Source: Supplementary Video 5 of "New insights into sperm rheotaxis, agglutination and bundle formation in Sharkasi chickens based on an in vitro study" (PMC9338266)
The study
The authors put fresh semen from Sharkasi (naked neck) roosters into a microfluidic channel, meant to resemble roughly in cross-section the sperm storage tubules of the hen, and film how sperm move in a flowing fluid. The paper distinguishes single ("lonesome") sperm from thread-like groups of many sperm ("bundles").

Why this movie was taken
It belongs to the part describing bundles in the channel under flow. Semen was diluted in Beltsville poultry extender (1:40 for the motility work). There is no stain or fluorescent marker; the image is greyscale, apparently phase contrast, in one panel between black bands. The channel is 200 µm wide, 20 µm high and 3.6 cm long; flow is driven by hydrostatic pressure, kept at an average of 33 ± 5 µm/s in the study. Flow direction, the bright area along the upper edge and the small dark dots are not labelled. No clock or scale bar is printed. Some filming used 30 frames/s and some a 950 frames/s camera; which applies here is not stated.

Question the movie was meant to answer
How do sperm, single or grouped, behave in the channel and in relation to its surfaces?

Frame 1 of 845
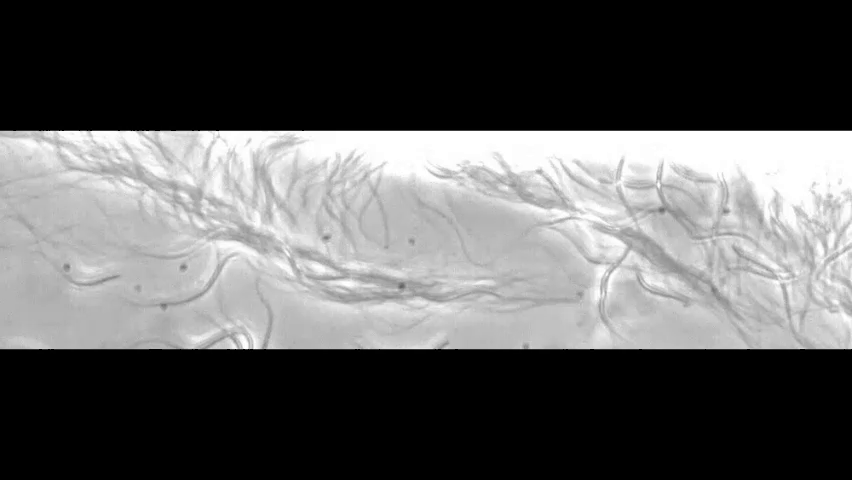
Rooster sperm are long, thread-like cells: a slender, slightly curved head, a short midpiece packed with mitochondria, and a long flagellum in which dynein motors slide microtubules to produce the travelling bend that drives swimming. In the hen, sperm that pass the vagina enter storage tubules at the uterovaginal junction and can stay fertile there for weeks. How they hold position is debated; swimming against fluid flow, contact with the lining and grouping with other sperm are all candidates. This shallow channel tests those mechanics without epithelium or its secretions, so it asks what sperm, walls and flow can do alone.

Here many sperm are already grouped. Two thick cords of roughly parallel filaments run obliquely from the bright upper border into the channel, fraying into separate strands at their ends, as expected of cells aligned side by side rather than fused. Along that border a dense fringe of sperm projects inward; many look thicker at the border and thinner inward, so heads probably face it, though this does not show what holds them. Other filaments lie apart. Their thick, double-edged stretches match the thick part of the short curved cell by the left dots, so each is probably one sperm's head and midpiece rather than several cells abreast. Shared alignment could reflect adhesion (Sharkasi bundles carry a sticky extracellular coat, PMC9640612), synchronised beating or flow. One still cannot separate these, nor show which cells are motile.

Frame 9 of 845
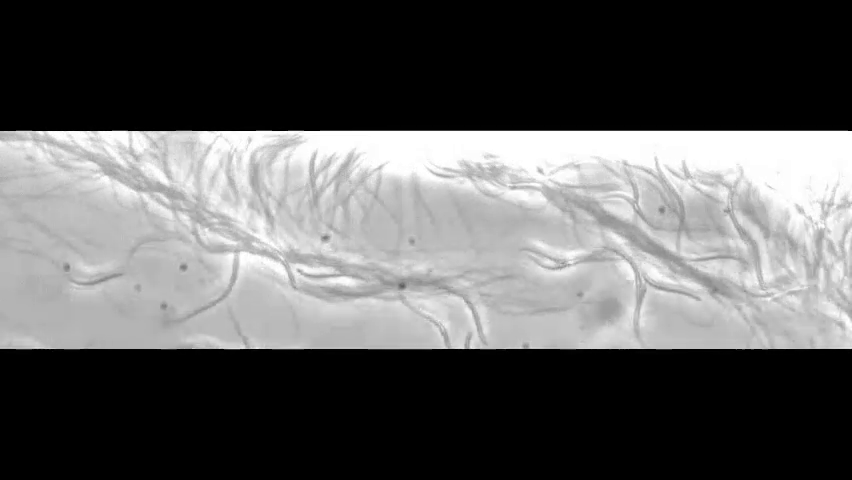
Sperm held along the border beat in place while freer sperm are already moving through the channel. Flagella redraw their bends within a few frames, yet both cords keep their oblique paths, and many fringe cells stay rooted along the wall and sweep their free ends, so dynein-driven thrust is probably working against tethering or crowding. A filament lying crosswise beneath the right cord meanwhile shifts sideways, away from the left cord, by more than half the length of a head plus midpiece. Propulsion acts mainly along a cell, so flow is probably carrying it.

Beside the right-hand cord, strands spread, cross and draw together again, so they slide and bend independently rather than being glued along their length. That cord itself looks smoother and tighter, perhaps because beating neighbours align through hydrodynamic coupling, though adhesion could do the same.

Two short, thick curved segments, one near the left dots and one below the right cord, move little, while a thin thread beside the left one changes course. These are probably heads and midpieces of held cells with free flagella. The dark dots belong to the optics, so they cannot report flow direction.

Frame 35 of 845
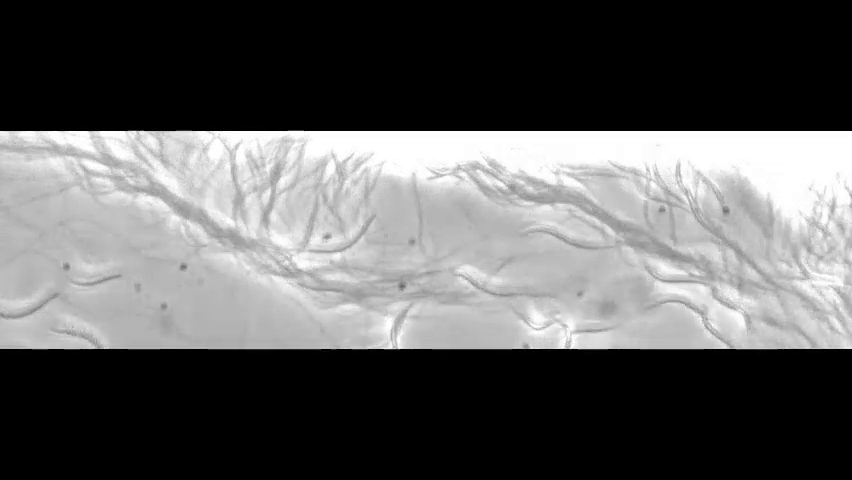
The right-hand cord behaves as a dynamic association rather than a fixed rope: its strands splay into separate filaments soon after the previous frame, then draw together into a dense band again with its path almost unchanged. A permanently glued bundle would not open this way. Weak, reversible contact, or beating neighbours that slip in and out of step and are drawn back alongside each other, would fit better. Both cords persist, so a stable group does not require each member to stay in place.

Below them, freer filaments travel steadily the same way, from the left cord toward and past the right one, and new ones enter at the lower left. The one lying crosswise beneath the right cord keeps moving sideways in even steps, about 3 pixels a frame, while it still bends. Flow is therefore probably carrying it, and this gives a working downstream direction, along which both cords slant.

The short curved cell by the left dot stays put, so it is held against that flow. The one under the right cord keeps its place with only a slight shift and swing, suggesting a looser hold.

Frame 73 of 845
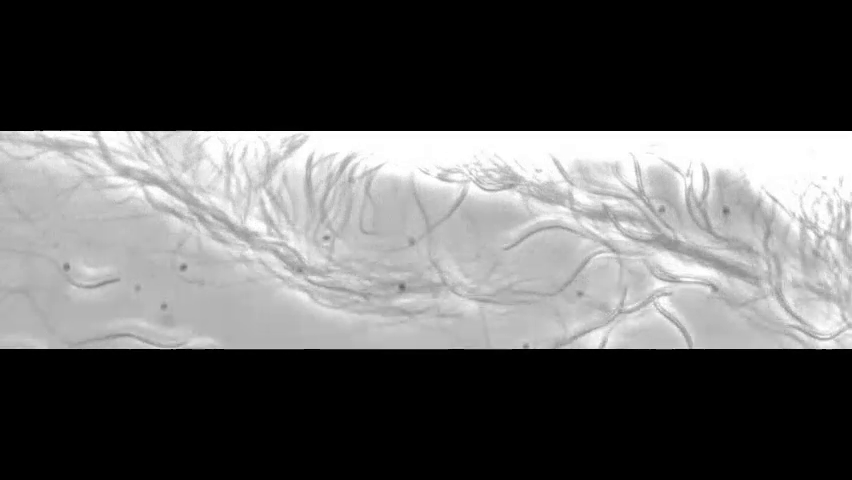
The right-hand cord is loosening unevenly. It is still compact midway through the interval, then its strands part; by now the half nearest the border has opened into separate, differently bent filaments while the far half stays tighter. Cohesion therefore seems to be set locally, probably by how well neighbouring flagella stay in step and in contact. Uniform adhesion along the cord would not readily explain this, though flow or bending strands could also pry it open. The left cord keeps its path with smaller splaying.

Around the cords, filaments probe the gaps: one at the fringe's edge straightens toward the upper end of the right cord and appears to touch it, then swings to a steeper angle with its upper end still close by. Others below bend strongly and now seem to bridge the tail of the left cord and the right cord. Such contacts could recruit cells, but no filament is clearly seen joining, and crossing at different depths would look alike. Upstream, a freer cell passes below the held cell by the left dot, its thick end leading and its thin tail trailing; it lies along its path, so swimming may add to its drift. The two curved cells remain held.

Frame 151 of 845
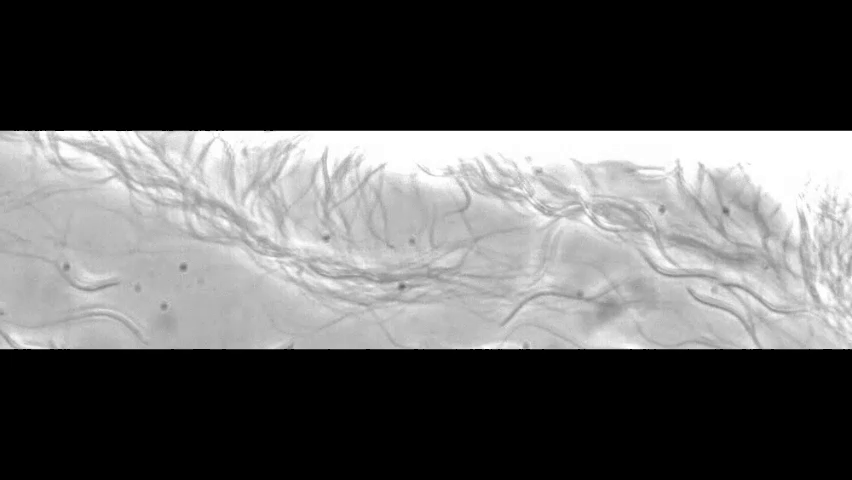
The cords keep exchanging tight and loose states while holding their place. The right-hand one, which was opening at the last note, soon narrows again near the border, loosens, partly regathers, then parts into wavy strands that cross and leave gaps between them. The earlier loosening was therefore one phase of a fluctuation, not the start of break-up. Beating probably drives both states: flagella in step can lie close, while mismatched bends push neighbours apart, though weak adhesion could help them regather.

The left cord also ends more frayed, its tail fanning into separate filaments. One thick filament bends out from its lower side, lies back against the cord, and slides downstream along its underside before bending out again farther along. It is probably the same cell throughout, either a member slipping out along its neighbours or a passing cell held briefly beside them; either way contact with the cord did not stop it sliding.

The curved filament under the right cord now appears continuous with a strand leaving it, so my reading of a head stuck to the channel surface is doubtful; the cord itself may hold it, perhaps by its tail. The curved cell by the left dot still stays put, so surface anchoring remains plausible there.

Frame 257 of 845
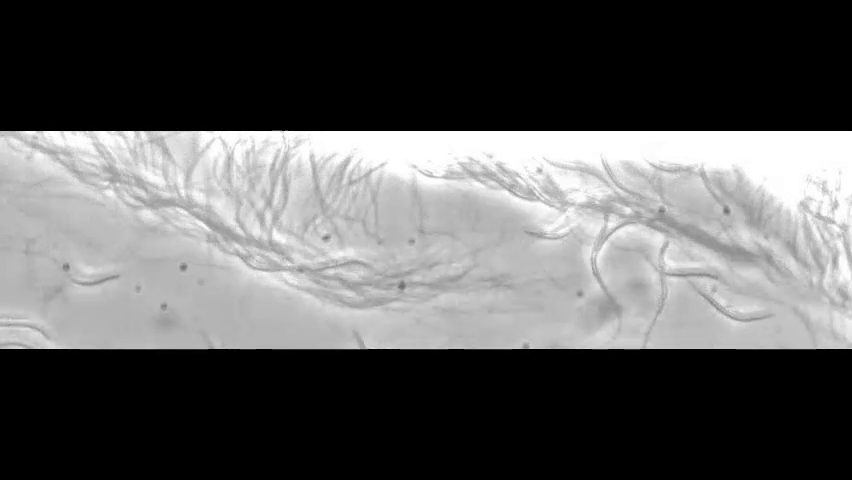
The right-hand cord is dividing into two mechanical states: its far half packs into a dense band and mostly stays packed, while the half nearer the border repeatedly opens into loops and crossing strands. Crowded flagella in the far half probably limit one another's bending, whereas looser neighbours can fall out of step. Stronger contact there would look similar, as would thin tails packing more closely than the thicker heads and midpieces nearer the border. The left cord holds its path and keeps fraying at its tail.

Traffic of freer cells is heavy and one-way. A bent filament lying crosswise to its path moves from the left cord's tail to beneath the right cord in nearly equal steps, about 3 pixels a frame, while its bend keeps changing. Swimming would not readily move a cell sideways so evenly, so flow is probably carrying it. A second, hooked filament follows the same way and now meets the right cord's underside, so it arrived from upstream rather than peeling off; overlap at another depth is still possible.

The short filament beneath that cord stays put after the neighbouring strand shifts, so surface anchoring, which I had doubted, is plausible again; the one by the left dot also holds.

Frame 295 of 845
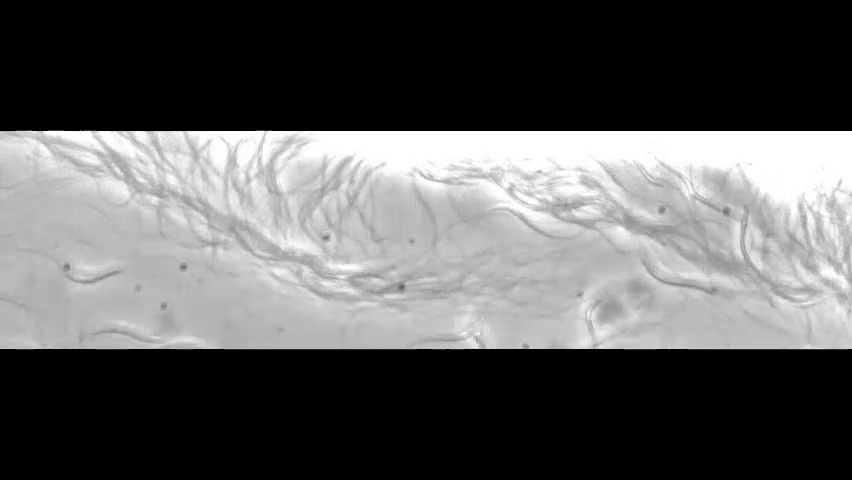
The right-hand cord's packed half has now loosened as well. It is a dense band for the first third of the interval, then blurs and broadens, and ends as separate, wavy strands toward its far end. Tight packing is therefore not a fixed property of that half, as my last note implied; it is probably another temporary state set by how closely neighbouring flagella fit together.

The loosening begins as thick, strongly bent filaments are carried downstream across this cord. Two meet in a V beneath it, one then spans it from the fringe to the open channel, and within about twenty frames similar filaments have moved past the short held cell toward the cord's far end. They may have pried strands apart or disturbed the beat, but timing alone cannot show this. They cross and move on rather than join, probably at another depth, which weakens the idea of recruitment.

The left cord narrows midway and frays again. The short filament below the right cord tilts but remains in place as they pass, and the one by the left dot holds, consistent with local holding.

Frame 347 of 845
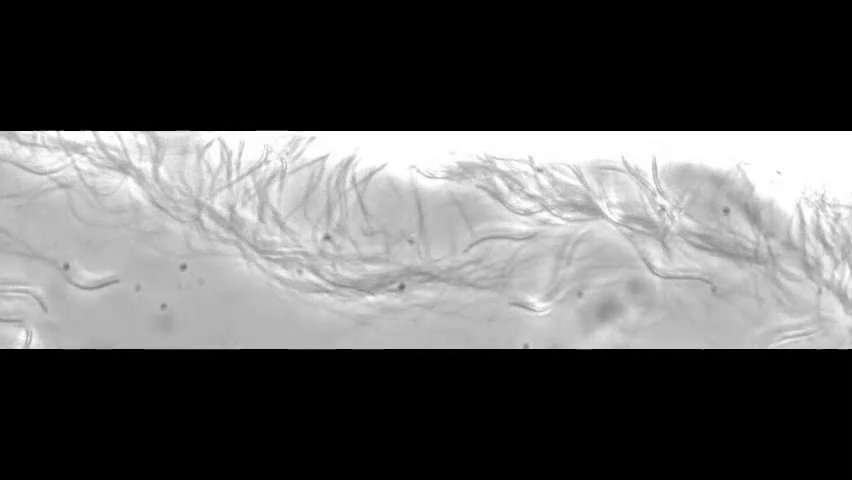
The right-hand cord regathers, so the loosening I described last was another reversible phase. Its far half packs back into a dense band within the first third of the interval and stays fairly compact, while the half nearer the border opens again by the end. It tightens while thick, bent filaments are still being carried over or beneath it, which weakens my suggestion that such filaments pry strands apart. Changes in how beating neighbours fit together, with or without weak adhesion, remain a likelier cause. The left cord shows the same reversibility: its frayed tail narrows into a dense band, then partly splays.

Between the cords, several filaments briefly meet the right cord's underside as a fork, then move on downstream. Soon only a separate, arched filament lies there, so contact does not ensure lasting recruitment. Blurred filaments nearby confirm that cells occupy different depths, and some apparent contacts may be overlap. Both short, curved cells remain in place, consistent with anchoring.

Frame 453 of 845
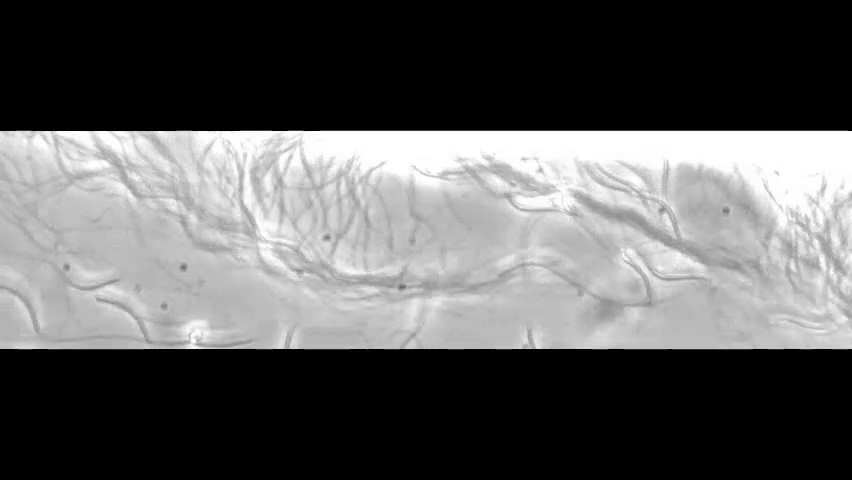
Freer cells go on travelling steadily past the stationary cords. A sharply bent filament leaves the left cord's tail and shifts in similar steps, nearly crosswise to its path, to the underside of the right cord. Upstream and below, a bright, looped knot trailing filaments advances in the same direction, slowly at first and then about twice as fast. A tangled clump is unlikely to swim so directly, so drift with the flow is the better reading, and the change of speed may mark a move to faster fluid farther from a surface. The cords hold their place, so collective beating, wall tethering or both probably resist that transport.

The right cord packs, loosens and repacks. Its densest stretch was in the far half early on but now begins nearer the border, although the part at the border itself stays an open mesh. The left cord tightens, then opens near the border, while a long, smooth strand arches from its tail to the bent filament beneath the right cord. This may be a member sliding out or a passing cell overlapping it. Both short, curved cells remain held.

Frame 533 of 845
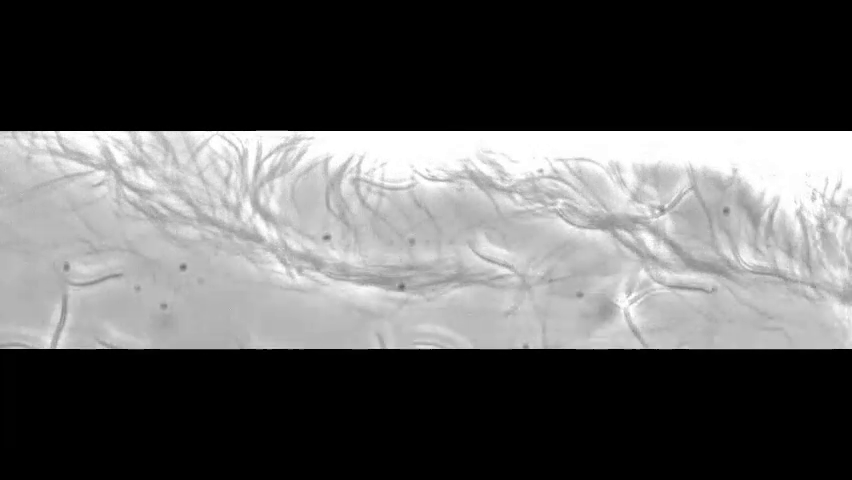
The tightest packing moves between and along the cords, so it is probably not tied to one place or one set of cells. The left cord's tail starts dense, loops open about a quarter of the way through, then regathers and stays mostly cohesive, though its tip still fans. The right cord loosens, repacks along its far half, opens near the border, and ends pinched there with strands parting beyond the pinch. Such shifts fit beating neighbours slipping in and out of register, with or without weak adhesion.

The long strand arching between the cords is soon replaced by differently bent filaments, and by the end no clear bridge remains. It was therefore a brief crossing or contact, not a lasting link. Later, a thick filament drifting in from the open channel reaches the left cord's tail and appears to cross it; overlap at another depth is possible.

The curved cell by the left dot holds. Beneath the right cord, the short filament twice folds steeply and swings back. It is the same cell throughout, and a strand runs from its upstream end to the cord. Its far end is therefore not stuck to the channel; it is probably held from its tail side, perhaps by the cord.

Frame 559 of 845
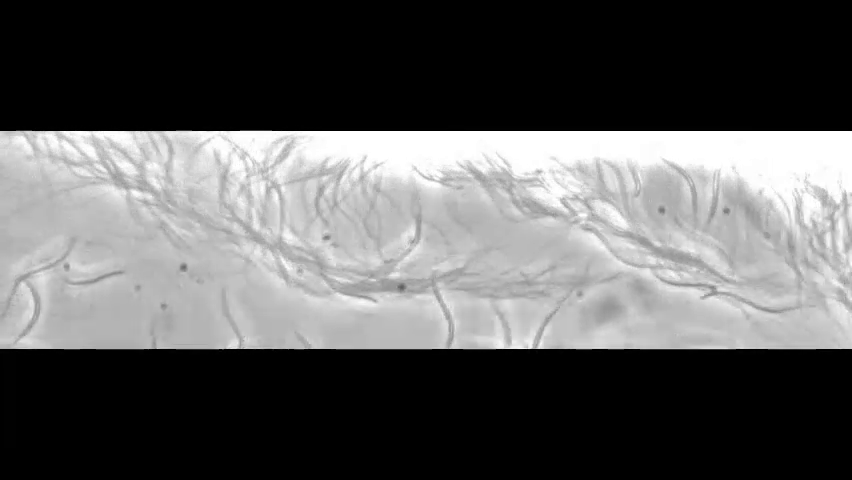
The flow keeps carrying freer cells past the held ones. A thick filament below the left cord moves in fairly even steps toward the right cord while lying nearly crosswise to its path; propulsion would mainly drive a cell along its length. Another, between the fringe and the left cord, shifts the same way and swings down onto the cord's tail, while others enter from beyond the left cord with the same heading. Both cords slant in that direction, as wall-held strands trailing downstream would, though they also beat.

The left cord starts compact, then opens near the border into a crossing mesh and frays at its tail. The right cord pinches and parts near the border, then regathers into a narrow band along its far half, with strands separate beneath. Neither is displaced, so loosening is not detachment.

The short filament beneath the right cord keeps its far end nearly still while its nearer part flexes. That end swung widely in the last interval, so its stillness now does not show anchoring there; a hold from its tail side still fits. The cell by the left dot also holds.

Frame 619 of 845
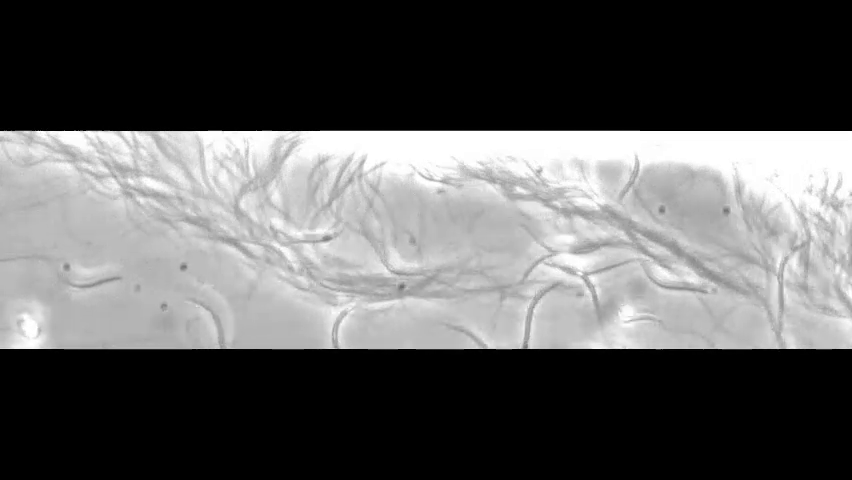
Flow-borne transport of the freer sperm is now clearest. A curved filament, already near the cell by the left dot, advances in nearly equal steps to below the left cord without turning along its path. Swimming would not readily do this, so the fluid is probably carrying it even if its flagellum still beats. Another filament passes across the cell by the left dot and reaches the left cord's underside while that cell stays put, so anchoring there withstands the flow. Filaments below the cords advance faster, perhaps because flow is quicker at their depth or distance from the wall.

The right cord keeps cycling: it pinches and opens near the border while its far half packs and loosens, then ends as a narrow, nearly continuous band. Beneath it, drifting filaments now meet in a branched cluster, but depth overlap could mimic contact and none is seen joining. The left cord frays and regathers. The short filament under the right cord remains held.

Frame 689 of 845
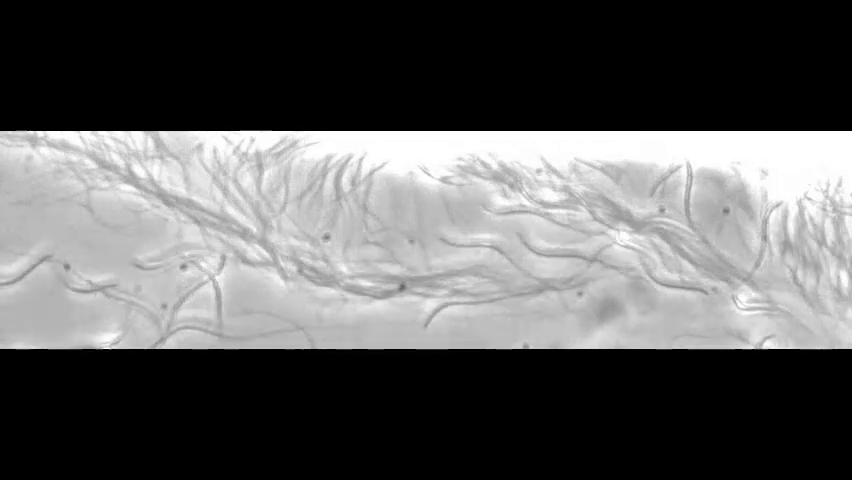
The wall-held cords stay put while the sperm groups around them keep re-forming. The branched cluster beneath the right cord lasts only briefly: it gathers into a star, comes apart, and by the end separate, wavy filaments lie there, so meeting did not make a lasting bundle. Another branched group appears upstream, below the left cord, around a bright knot that advances in nearly equal steps. That steady pace fits flow carrying a tangled clump of sperm, possibly with debris, and some filaments may only overlap it.

A filament in the pocket between the cords, apparently one cell, advances quickly at first, then slows and bends into a hook. The fringe and cords may shelter that pocket from flow, though its own swimming could also oppose the drift.

The right cord pinches, narrows, then opens near the border into crossing strands, while the left cord ends tighter. Both short curved cells hold, even as drifting filaments cross the one by the left dot, which supports anchoring.

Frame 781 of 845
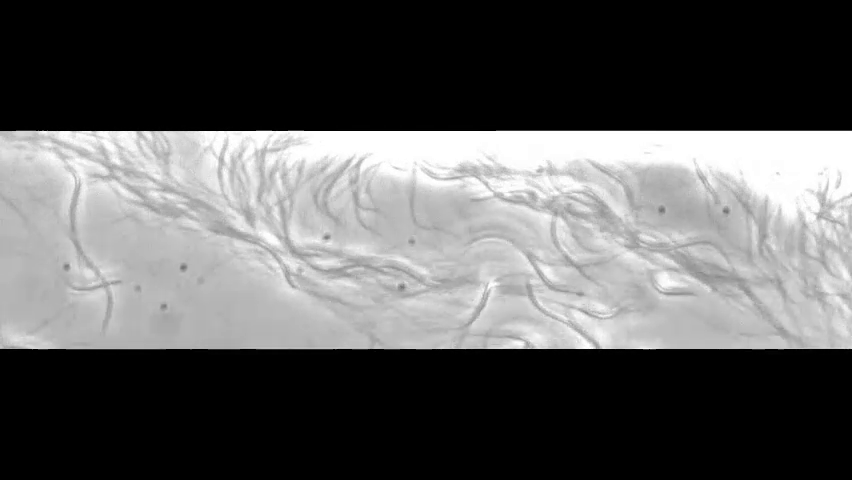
The left cord's tail now opens further than it did earlier in this interval. It alternates between a loose mesh and a narrow band, is dense again about two thirds through, then parts into a few wavy strands and a fan that slopes into the channel. The cord's wall-side part keeps its path, so this is probably flagella slipping out of register again. Some members could also have left, though none is seen going.

The right cord stays compact at first, then loops open near the border.

Upstream, the branched clump disperses early, which supports my view that such meetings are temporary. A long filament then enters and advances in fairly even steps while lying crosswise to its path, as a flow-carried cell would. It passes across the curved cell by the left dot, which stays anchored.

Beneath the right cord, the short filament bends sharply and its far end shifts, with a strand still running from its upstream end to the cord. It is the same cell bending, not another taking its place, so its far end is not fixed and the hold is probably on its tail side.

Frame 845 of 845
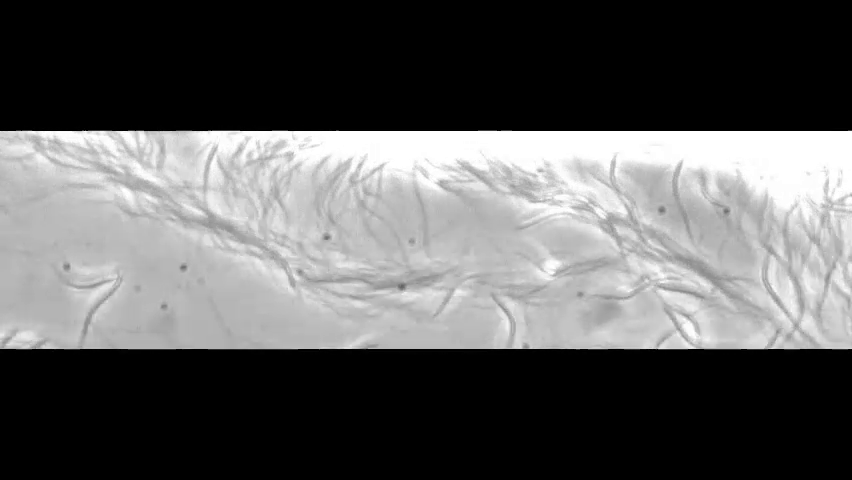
The left cord's tail, which had just parted, rapidly regathers, so that opening was not dispersal. Its strands draw into a band that now extends along the channel toward the right cord. Wavy strands span the gap for part of the interval, but they keep changing and no lasting junction is established; overlap at different depths remains possible. The right cord packs early, loops open, and ends loose near the border but tighter farther along.

Upstream, the long crosswise filament moves on, its thick part followed by a single thin tail, as one flow-carried cell. Another enters and drifts along the curved cell by the left dot from its upstream end to its tip. They form a V, perhaps just overlapping, while that cell holds. Beneath the right cord, the short filament straightens to its earlier slant in the same place before crossing strands obscure it, so it bends without being released.

Across the movie, wall-associated groups keep their station while freer sperm drift past. Wall tethering with reversible alignment of beating flagella probably explains this; the movie shows no sustained upstream swimming and cannot separate hydrodynamic coupling from adhesion, for which the sticky coat described on Sharkasi bundles (PMC9640612) is a candidate.

